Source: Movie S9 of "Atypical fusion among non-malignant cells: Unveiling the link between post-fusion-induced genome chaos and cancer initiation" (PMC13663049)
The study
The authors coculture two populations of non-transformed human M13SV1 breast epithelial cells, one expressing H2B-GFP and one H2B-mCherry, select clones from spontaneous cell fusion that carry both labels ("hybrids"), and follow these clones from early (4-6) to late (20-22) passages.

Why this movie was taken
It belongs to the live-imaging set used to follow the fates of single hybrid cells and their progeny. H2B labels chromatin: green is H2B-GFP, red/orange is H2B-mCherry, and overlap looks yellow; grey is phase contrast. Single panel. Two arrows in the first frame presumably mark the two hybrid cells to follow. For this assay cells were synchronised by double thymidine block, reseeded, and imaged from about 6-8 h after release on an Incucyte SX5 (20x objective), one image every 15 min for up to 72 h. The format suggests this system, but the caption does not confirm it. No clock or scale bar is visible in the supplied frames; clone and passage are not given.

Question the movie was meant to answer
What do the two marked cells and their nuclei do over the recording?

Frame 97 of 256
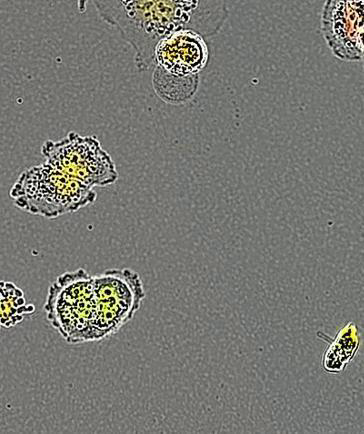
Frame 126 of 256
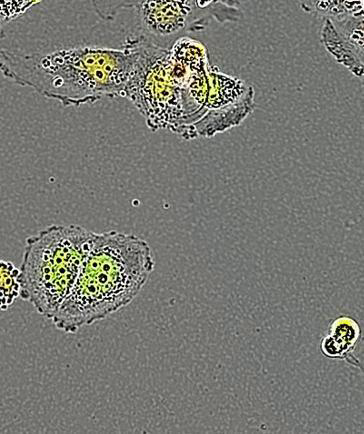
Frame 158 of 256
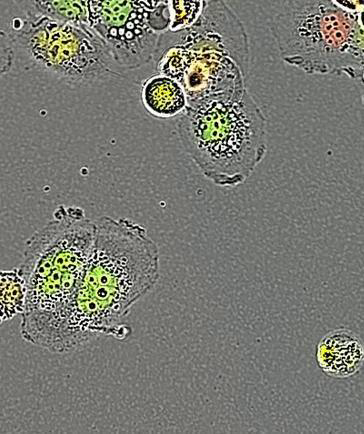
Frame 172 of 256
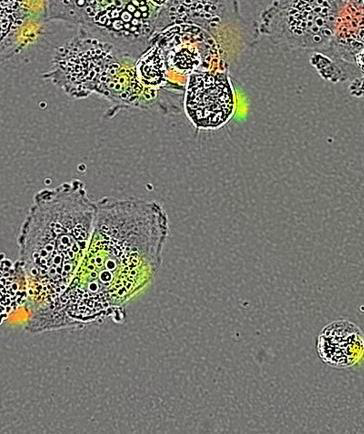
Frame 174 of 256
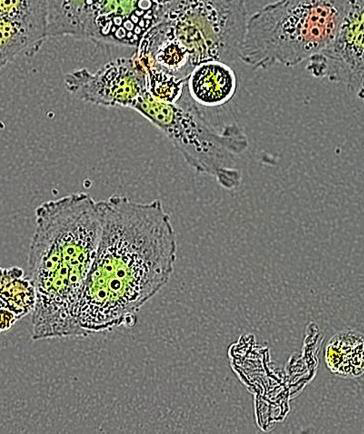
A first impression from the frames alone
The left cell stays in interphase for about 44 h after its failed division, in a line where a simple p53/p21 arrest is not the obvious explanation. Seen: after frame 80 the cell never rounds again, while neighbouring lineages divide about 19-23 h after their previous division (15 min per frame assumed). Known: M13SV1 was immortalised with SV40 large T, which normally disables p53 and Rb. The fibroblast G1 arrest invoked in the summary may therefore not transfer. Inference: possible causes include residual p53 activity, Hippo/LATS signalling, lost large T expression, a slow cycle, or replication without mitosis.

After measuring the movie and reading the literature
Failed division, then 44 hours without another
After trying to split and merging back, one fused breast cell went about 44 hours without dividing again, but its nucleus kept growing, much like a partner cell that never tried to split, and the authors already label the pair as endomitosis and endocycle.

First, what is missing. Whether this cell replicated its DNA, and whether p53 or p21 held it, cannot be tested on these images. The cause is therefore inference.

What is seen: the left marked cell rounds at about frames 68-74, pinches unequally at 75-76, and is one cell with a lobed nucleus by 78-80. In every third frame from there to 256 I find no second mitosis, and from frame 110 the halo score stays at or below 0.081 in all 147 frames, against 0.19-0.24 for five round mitotic controls, though two other control frames scored 0.106 and 0.135. A retraction at 235-242 keeps its nucleoli. At the assumed interval this is about 44.5 h. That is one cell.

Two facts limit its meaning. The cell is not idle: nuclear area grows 1.87-fold and green signal 2.07-fold between frames 120-129 and 247-256. This fits replication without mitosis but does not prove it, because a neighbour that does divide grows about as much. And the right marked cell, which failed nothing, shows no mitosis in 64 h and grows too. So the wait cannot be assigned to the failed division. In S8 another cell that left mitosis undivided tried again about 30 h later, so one of two such cells stayed undivided. S6 and S7 each hold a large undivided, growing cell, but the S7 cell is first bright and round for about 50 frames, so a slipped mitosis there is possible.

The first reader's argument is partly supported. M13SV1 does come from large T transfection (abstract). But large T does not rule out a p53/p21 response in fibroblasts, and the source shows strong p21 with faint p53 in all three hybrid clones, which it reads as p53-independent. A p21 pause is a leading candidate; the blots are of populations. Synchronisation and slow attachment may add delay.

The paper captions this movie "Endocycle and endomitosis of two hybrid cells" and plots rising mean nuclear area in hybrids over 24-72 h. The main Fig. 3 image could not be opened. The nearest outside work is a preprint where p21 level separates endocycling from endomitosis and both lead to a polyploid pause. What remains new is one undrugged hybrid's timing.

Commitment: ordinary slow or paused polyploid cell, 70%. PCNA or FUCCI with DNA content, p21 and p53 in the same cell, beyond 72 h, would decide.

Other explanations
1. Sustained p53/p21 G1 arrest after failed cytokinesis. For: 1 cell without later mitosis; high p21; SV40 large T BJ cells still mount p53-dependent p21. Against: nucleus keeps growing; faint p53 bands, and the authors favour p53-independent p21. About 0.2, overlapping the p21 pause. Not tested in this cell.
2. Arrest caused by failed cytokinesis itself (Hippo/LATS, extra centrosomes). For: timing. Against: the right cell did not fail and did not divide; S8 re-entered. No marker. About 0.1.
3. Delay from double thymidine, reseeding or poor attachment. For: both cells are round or blebbing for 80 frames or more; PMC554097 blames standard synchronisation damage for G1 arrest. Against: neighbours in the same field divide. Contributory, about 0.3.
4. Missed mitosis. Against: a check. Below 0.02.
5. Wrong clock. Hours would scale; the frame ratio (178 against about 72 for a dividing neighbour) would not.

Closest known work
Nearest: PMC12871375 (preprint, opened). Breast cancer cells on genotoxic drugs: high p21 gives endocycling, insufficient p21 gives slippage or endomitosis, both reaching a polyploid G0 that can last beyond 5 days. Same: both fates, long pause. Different: drugs, cancer lines, direct cycle reporters. Left as new: one undrugged fusion hybrid's timing, without markers.
- PMC13663049 (source, opened): names both fates, reports p21; no interval for this cell.
- PMC7619399 (opened): SV40 large T BJ cells can still raise p21 through p53; weakens the premise that large T rules this out.
- PMC554097 (opened): no tetraploidy checkpoint in fibroblasts; synchronisation damage can arrest.
- PMC8986533 (opened): new tetraploid RPE-1 cells show only slightly longer G1; differs in timing.
- PMC2989327 (abstract): M13SV1 came from SV40 large T transfection.
- PMC5287111 (abstract): PIDDosome, extra centrosomes to p53/p21.
- PMC5177773 (abstract): live imaging of endoreplicating giant cancer cells.

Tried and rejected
- First tracking and first montage scripts failed; rewritten.
- Automatic tracking of neighbour nuclei slipped between cells; replaced by hand-placed seeds, whose frame 198 green value failed and was dropped.
- Halo score described earlier as per-frame: it misses 79 and 82-96, now stated.
- Mitosis at 235-242: rejected, nucleoli persist.
- Green or red totals as DNA content: rejected, display composite.
- Neighbour cycles of 19-23 h: one measured about 18 h, another over 23 h undivided.
- S7 as a clean no-mitosis case: weakened, long bright round phase first.

